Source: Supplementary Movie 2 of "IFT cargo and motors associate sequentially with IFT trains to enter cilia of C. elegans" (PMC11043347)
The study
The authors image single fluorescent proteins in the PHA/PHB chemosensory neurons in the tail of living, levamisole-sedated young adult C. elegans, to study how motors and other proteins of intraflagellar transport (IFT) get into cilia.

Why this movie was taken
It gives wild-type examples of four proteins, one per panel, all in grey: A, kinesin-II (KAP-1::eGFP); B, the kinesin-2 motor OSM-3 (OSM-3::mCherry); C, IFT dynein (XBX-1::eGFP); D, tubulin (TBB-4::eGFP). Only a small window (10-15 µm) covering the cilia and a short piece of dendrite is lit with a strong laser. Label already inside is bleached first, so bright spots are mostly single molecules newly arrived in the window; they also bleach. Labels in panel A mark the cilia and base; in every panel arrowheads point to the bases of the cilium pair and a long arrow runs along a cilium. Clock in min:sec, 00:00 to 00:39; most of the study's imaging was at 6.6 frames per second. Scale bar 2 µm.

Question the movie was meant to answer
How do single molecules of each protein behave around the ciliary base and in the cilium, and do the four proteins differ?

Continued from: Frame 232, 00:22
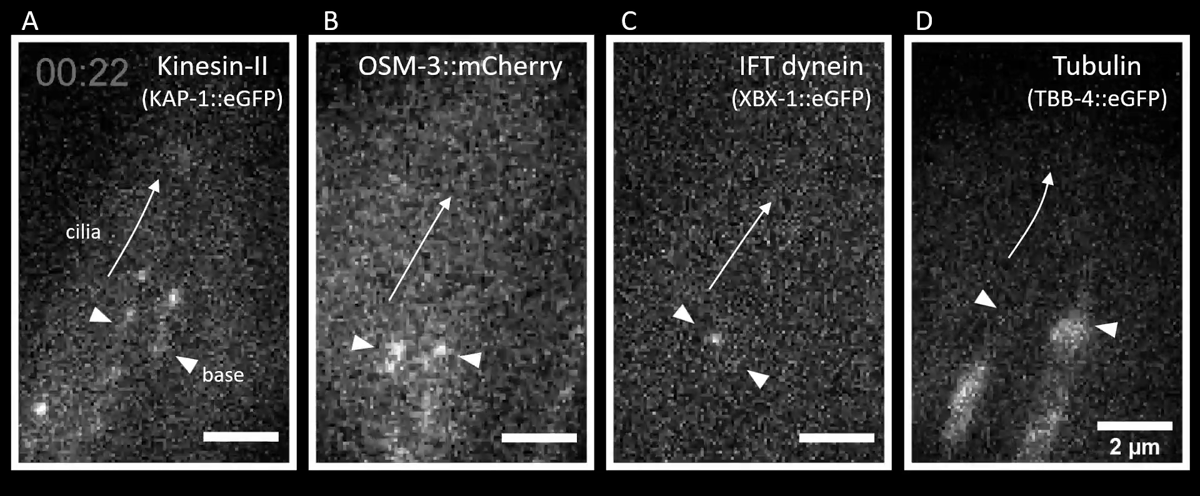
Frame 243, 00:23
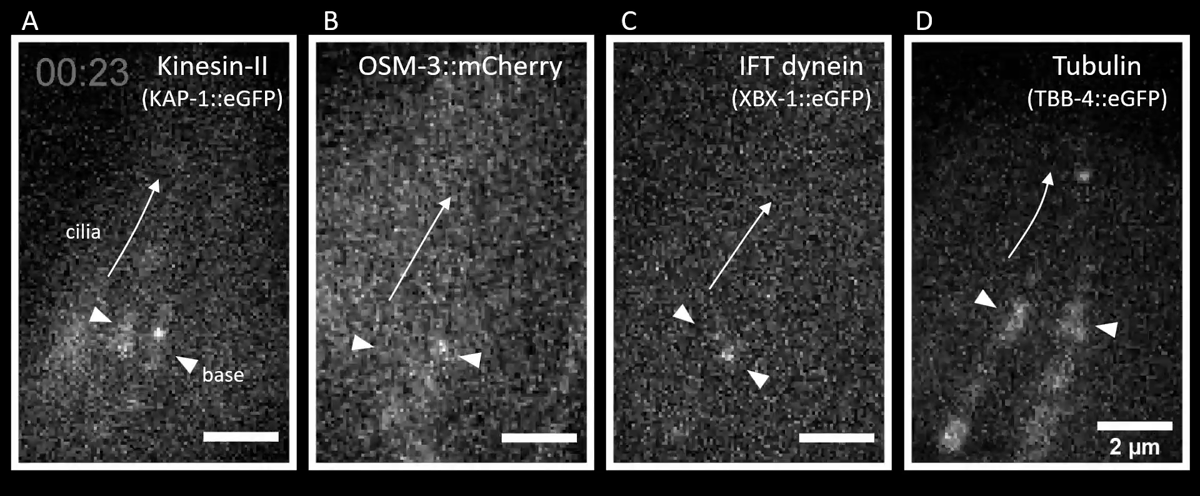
Kinesin-II in the partner cilium, whose back-and-forth shifts I could not resolve, now looks as if it has turned around. A spot steps inward by about 1 µm, mostly within half a second, then holds just beyond the base, as expected of dynein cargo reaching the gate. That is close to the speed of dynein-driven trains in other work [PMC5331336], but another spot sits near the base meanwhile, so a swap of molecules remains possible. In the other cilium, kinesin-II gains up to 0.4 µm more before fading, while dendritic haze gathers at its base.

OSM-3 does not stay at either base: both signals vanish within a few tenths of a second, and only one base is refilled.

The dynein newly docked just beyond its base inches outward by no more than about 0.2 µm and flickers once, too little to call entry but without any drift back. Another docks about half a micrometre away, nearer the dendrite.

Tubulin's basal pile-up disperses without visibly filling the cilium. A single tubulin appears far out and stays put, probably axoneme-bound or paused; its route there is unclear.

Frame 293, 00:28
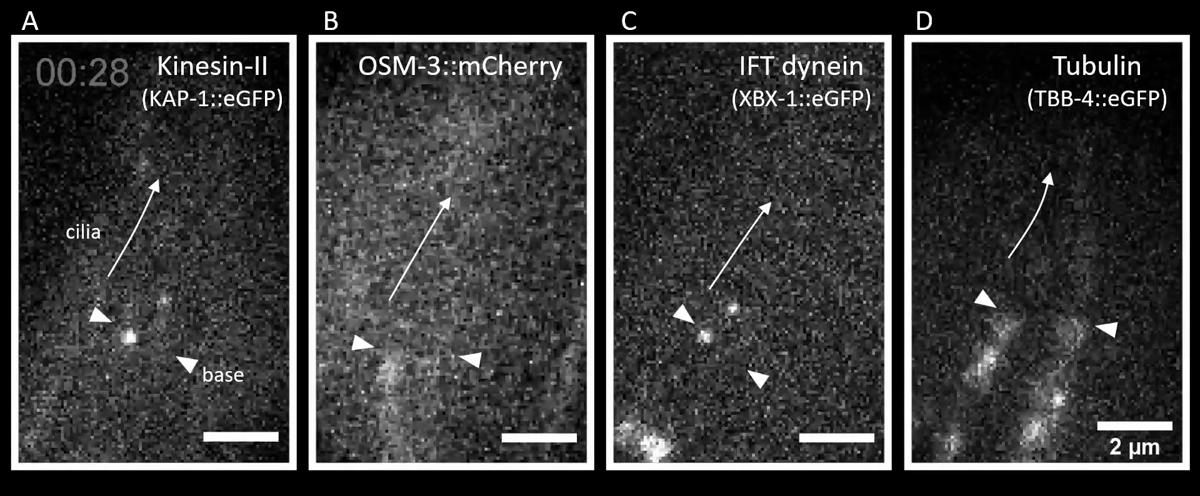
Dynein shows both halves of its cycle in one interval. The molecule that was inching just beyond one base keeps creeping, then quickens and travels about 2 µm into the cilium over roughly 4 s, as expected of cargo carried through the slow gate by kinesins. Another dynein appears far out and comes the other way, about 2.6 µm in 2 s, accelerating to nearly 2 µm/s, the pace of dynein driving a returning train. One is lost where they meet, so identities could have crossed. A dendritic dynein meanwhile reaches the base and docks while the returning one is still inside.

Kinesin-II beyond the partner base gains about half a micrometre and is lost; a newcomer at that base disappears too. Farther out, kinesin-II moves inward by about 1.2 µm in a second, hovers about 1 µm from the base, then edges out again. In the other cilium it runs about 0.8 µm outward and is lost, and a bright newcomer appears at that base.

Distal tubulin holds almost still for about 3 s before vanishing, strengthening axonemal binding, while weaker tubulin signals jump about in the cilium as diffusing molecules would. OSM-3 refills below the bases and flickers along the first 1-2 µm of one cilium, too faint to follow.

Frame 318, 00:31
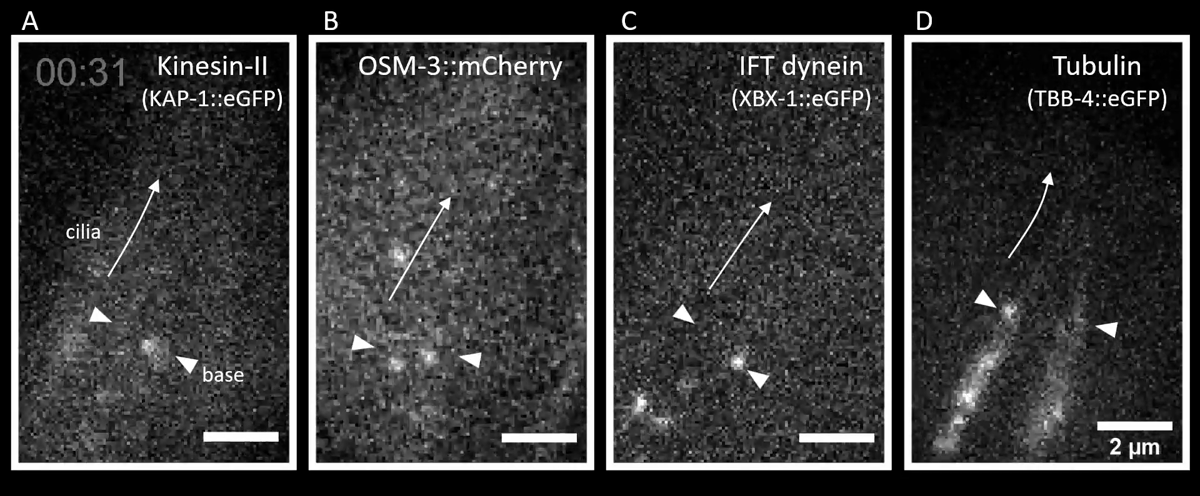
Dynein is docking at one base after the other. The molecule that came from the dendrite holds still at the first base for about a second, then vanishes by bleaching or release; the returning dynein is lost just short of that base, so whether it crosses the gate is not seen. Meanwhile the dendritic cluster breaks up, smears toward the other base within about half a second, condenses just below it, gains about 0.4 µm and then holds. Diffusive arrival followed by capture fits this. Far out, a dynein moves about half a micrometre outward in less than half a second, a fast run on a train whose earlier course was not visible.

Kinesin-II stays held at one base for nearly 2 s and disappears without departing, probably bleached or released, while newcomers gather at the other.

OSM-3 far along one cilium also moves outward quickly, about 0.5 µm in under half a second, as expected beyond the gate. Behind it, a faint OSM-3 works outward from about 1 to more than 2 µm along the cilium, probably on a later train. Later OSM-3 gathers at both bases.

Tubulin refills one dendrite and ends in a bright spot at the base, with little beyond, again favouring restricted entry.

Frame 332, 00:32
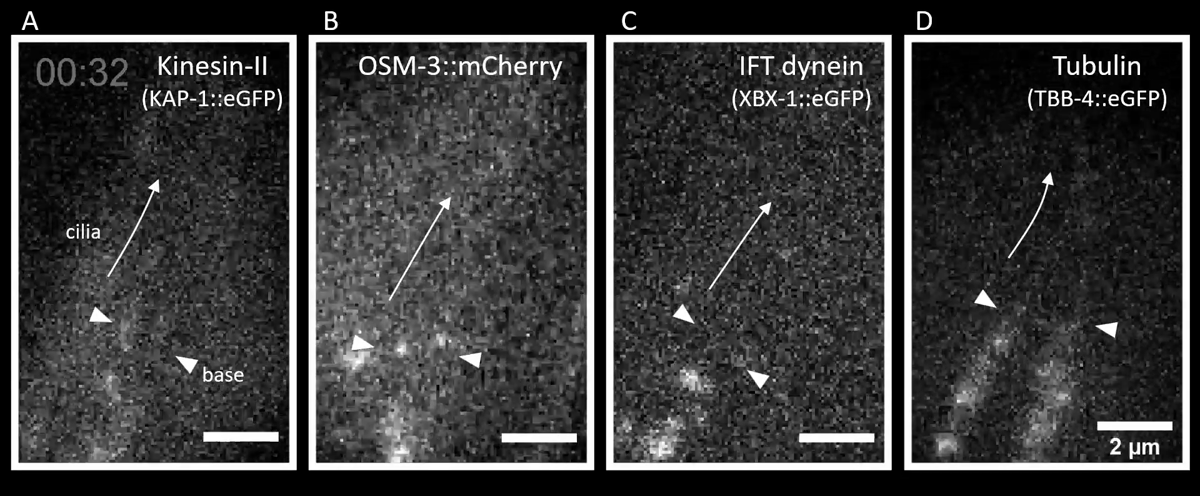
OSM-3 is now being captured at one base and carried far along the other cilium. The molecule at one base advances in small outward steps, about 0.4 µm in roughly 1.5 s with no clear reversal. Free diffusion would scatter it more, so this crawl fits a motor captured by a train and working through the transition zone. Well beyond the gate of the partner cilium, a faint OSM-3 keeps moving outward by about 1 µm in the interval, so an earlier train is still under way. The OSM-3 at the partner base vanishes; a diffuse wave then comes up the dendrite and leaves a compact spot just beyond that base, probably a newly captured molecule.

Kinesin-II holds at its base for about three-quarters of a second and disappears without departing, while haze gathers at the other base. Dynein's hold at its base also ends without entry. Its dendritic molecules drop back, regroup and spread toward the other base, but the brightest stay more than 1 µm short, again like diffusion.

Tubulin lingers briefly at one base before the dendritic pool recedes. A distal tubulin flashes too briefly to track, and the cilia stay dim.

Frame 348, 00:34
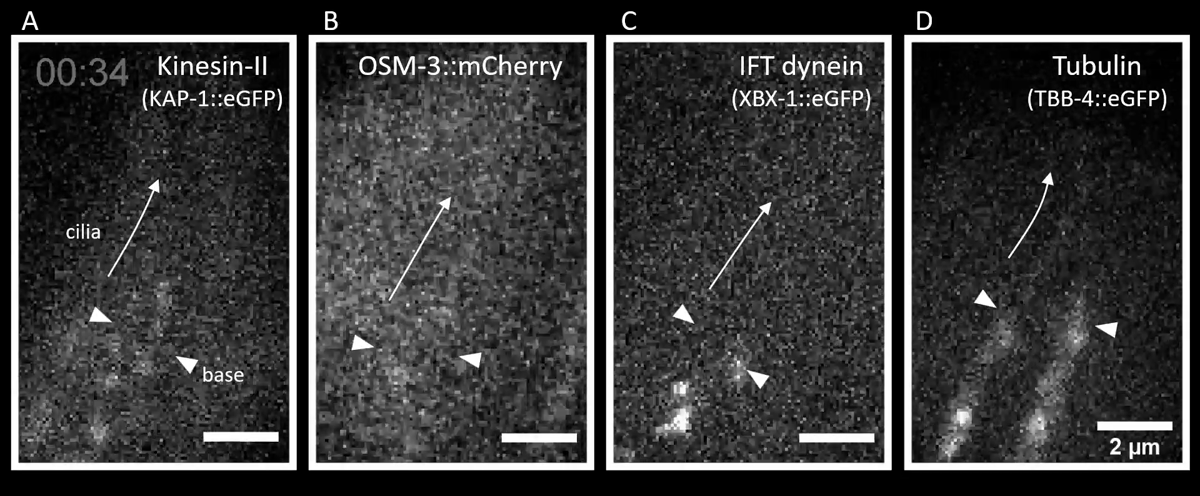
OSM-3 delivery is still outpacing visible entry. The molecule I described as captured and crawling at one base is lost almost at once, so its crawl cannot be confirmed as successful loading. A fresh OSM-3 then appears close by and holds for about a second, moving less than 0.2 µm, probably captured and waiting for a train. At the partner base, a broad cloud condenses and largely disappears within half a second. A compact OSM-3 is then seen about 0.4 µm farther out, either a survivor of that cloud or a new arrival. Both end by bleaching or release, leaving mainly dendritic haze. Only the faint OSM-3 far along that cilium keeps moving outward, toward 5 µm from the base, the lone visible success of an earlier entry.

Kinesin-II gathers intermittently at both bases. One finally appears over 1 µm beyond the partner base, too far for a normal run from there in the time available, so its route is unresolved.

Most dynein keeps rearranging in the dendrite, although one stays put about 2 µm below a base for roughly a second, perhaps transiently tethered; another reaches the second base.

Tubulin refills both dendrites and extends slightly past one base, but the cilia remain dim.

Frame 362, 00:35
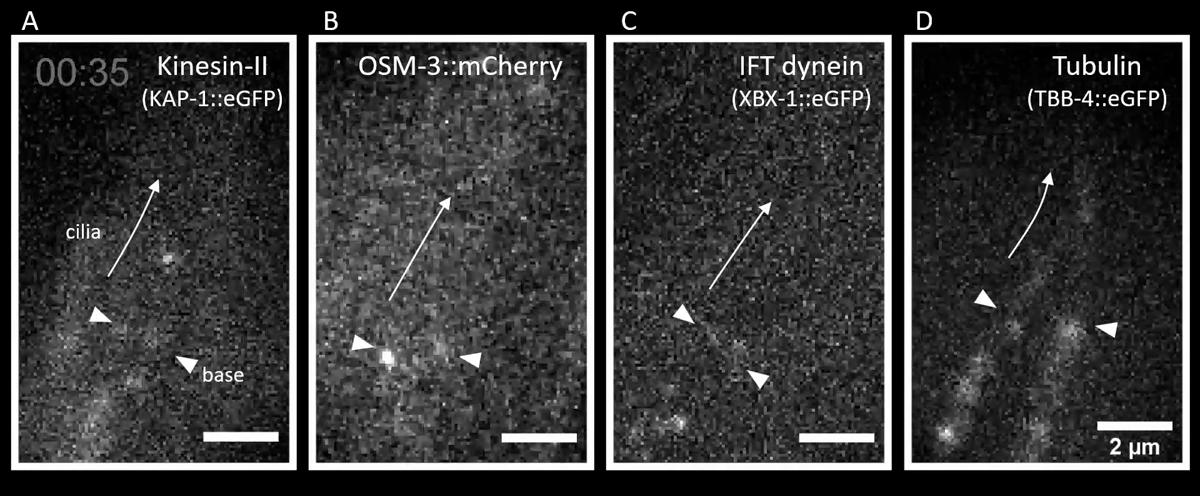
Kinesin-II is now being carried outward by IFT in the partner cilium. The molecule whose route was unresolved advances by about 0.7-0.9 µm in roughly 1.5 s, dimming briefly on the way. That pace fits a train in the proximal cilium, so it is probably train-bound, although its entry was not seen. Behind it, another kinesin-II reaches the base, steps about 0.4 µm outward, then fades within a second, more like failed capture or bleaching than departure.

OSM-3 repeats its supply sequence: a wave comes up one dendrite and condenses at the base, where a bright molecule ends up nearly stationary, probably captured but not yet loaded. OSM-3 also recurs at the partner base without visible entry.

Dynein at the second base flickers in place, while the dendritic cluster breaks up and retreats.

Tubulin refills and drains both dendrites. Faint, elongated signal appears in the cilia at the end, perhaps a few molecules diffusing too fast to resolve, so restricted entry need not mean none.

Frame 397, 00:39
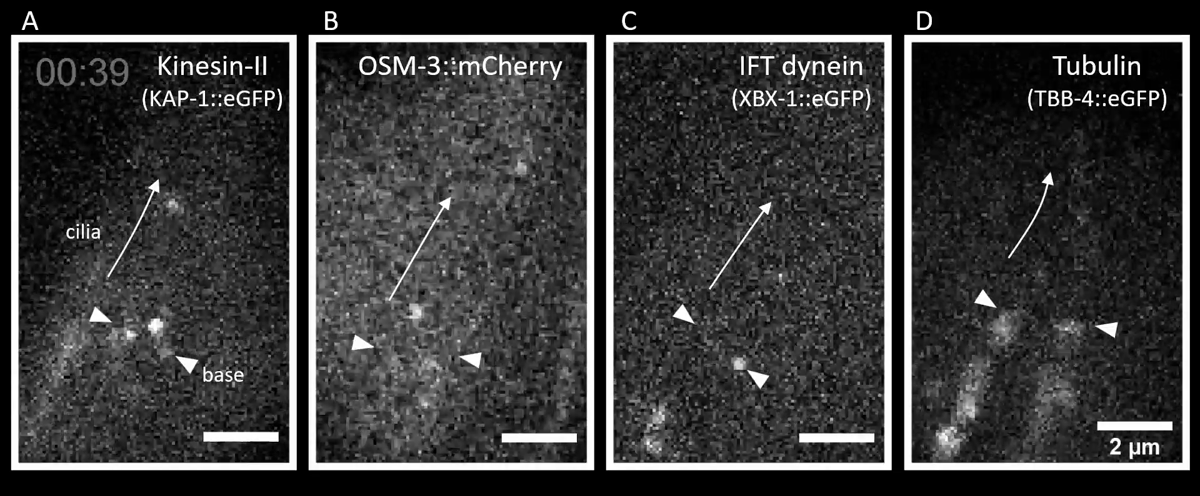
OSM-3 that I described as captured but not yet loaded is now carried into its cilium. It barely shifts at first, then takes lengthening outward steps, about 1.4 µm in 3.4 s with roughly 0.4 µm in the last half second, as if a train crawled through the transition zone and sped up beyond it. It dims once, so identity is not certain. A new OSM-3 wave meanwhile floods both bases and disperses.

Kinesin-II that was moving outward pauses for about a second, then comes back about 1.5 µm in under a second, fast enough to be dynein cargo. It stalls about 1.2 µm beyond the base, where the slow gate region probably begins, and then moves in again as it becomes hard to separate from neighbours. Below it, another kinesin-II creeps outward by 0.4-0.5 µm in over 2 s, so return and entry meet near one gate. A third holds at the other base.

Dynein docks at one base for about a second, vanishes, and dynein reappears there, perhaps by renewed capture. Tubulin gathers at both bases, but the faint ciliary signal does not build, so entry remains limited.

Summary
Proteins reach the base of each cilium through the dendrite, are captured there, and either board an IFT train through the transition zone or disappear, by release or bleaching. All four proteins made outward runs, often a slow crawl near the base followed by faster travel. OSM-3 did so repeatedly: one molecule went from a base to about 4 µm along in 00:07–00:13, and another entered at 00:35–00:39. Tubulin ran outward at 00:00–00:02 and again from a base at 00:07–00:10. Dynein ran at 00:00–00:02 and crept from its base to about 2 µm in 00:22–00:27. Kinesin-II waited at bases, then advanced (00:15–00:19, 00:18–00:23). It also came back from well short of the tip (00:05–00:07, 00:09–00:12, 00:36–00:37), at speeds near those of dynein-driven trains, and a dynein returned at 00:27–00:28. OSM-3 came up the dendrites in waves that condensed near bases within a fraction of a second and often dispersed (00:17–00:23, 00:31–00:35). Dendritic tubulin rose and fell throughout while the cilia stayed dim. Capture was therefore commoner than completed entry, although bleaching cut many tracks short.

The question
Partly answered. All four proteins share the route of arrival, capture and slow entry, and dendritic arrival looked diffusive, as measured for kinesin-II and dynein in other work [PMC11970479]. They differ afterwards. Kinesin-II repeatedly turned back within the first 4 µm. OSM-3 sped up and kept going outward, and no return was seen. Dynein docked for one to several seconds; it was seen both riding out and driving back. Tubulin has the largest dendritic pool, ending near the bases, rare train-like runs (00:07–00:10), and stationary distal molecules held for about 3 s (00:09–00:12, 00:23–00:27). The movie shows one example per protein, imaged in separate panels without a train marker. Entry rates, dwell times, and the shares of transport and diffusion would need many tracks.

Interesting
First, kinesin-II returned to a gate, held there for about 3.5 s, and a spot from the same place then entered the cilium (00:09–00:19). This could be local reuse without leaving for the dendrite. Confidence is low: the returner crossed an outgoing molecule, and the waiting signal doubled and then halved, so a newcomer may have been the one that left. A longer-lived dye on KAP-1, imaged with a transition-zone marker, would test it.

Second, OSM-3 reached the bases in waves (00:17–00:22, 00:31–00:39). Supply could be clustered or pulsed, or this may be chance diffusion of several molecules. The waves are fairly clear, but their cause is not; bright background also flickers outside the neurons in this panel, and small worm or focus movements could contribute. Co-imaging an inert soluble protein and testing arrival times against random arrival would separate these.

Third, tubulin showed two behaviours at once: one molecule crept from a base and sped up to about 1.2 µm/s, while another far out stayed put for nearly 3 s (00:07–00:12). Trains may deliver some tubulin to the axoneme, with the rest diffusing in. I am fairly confident of the run and of the binding, but no molecule was seen to pass from one state to the other. Faster imaging, in wild type and with IFT acutely stopped, would test this.

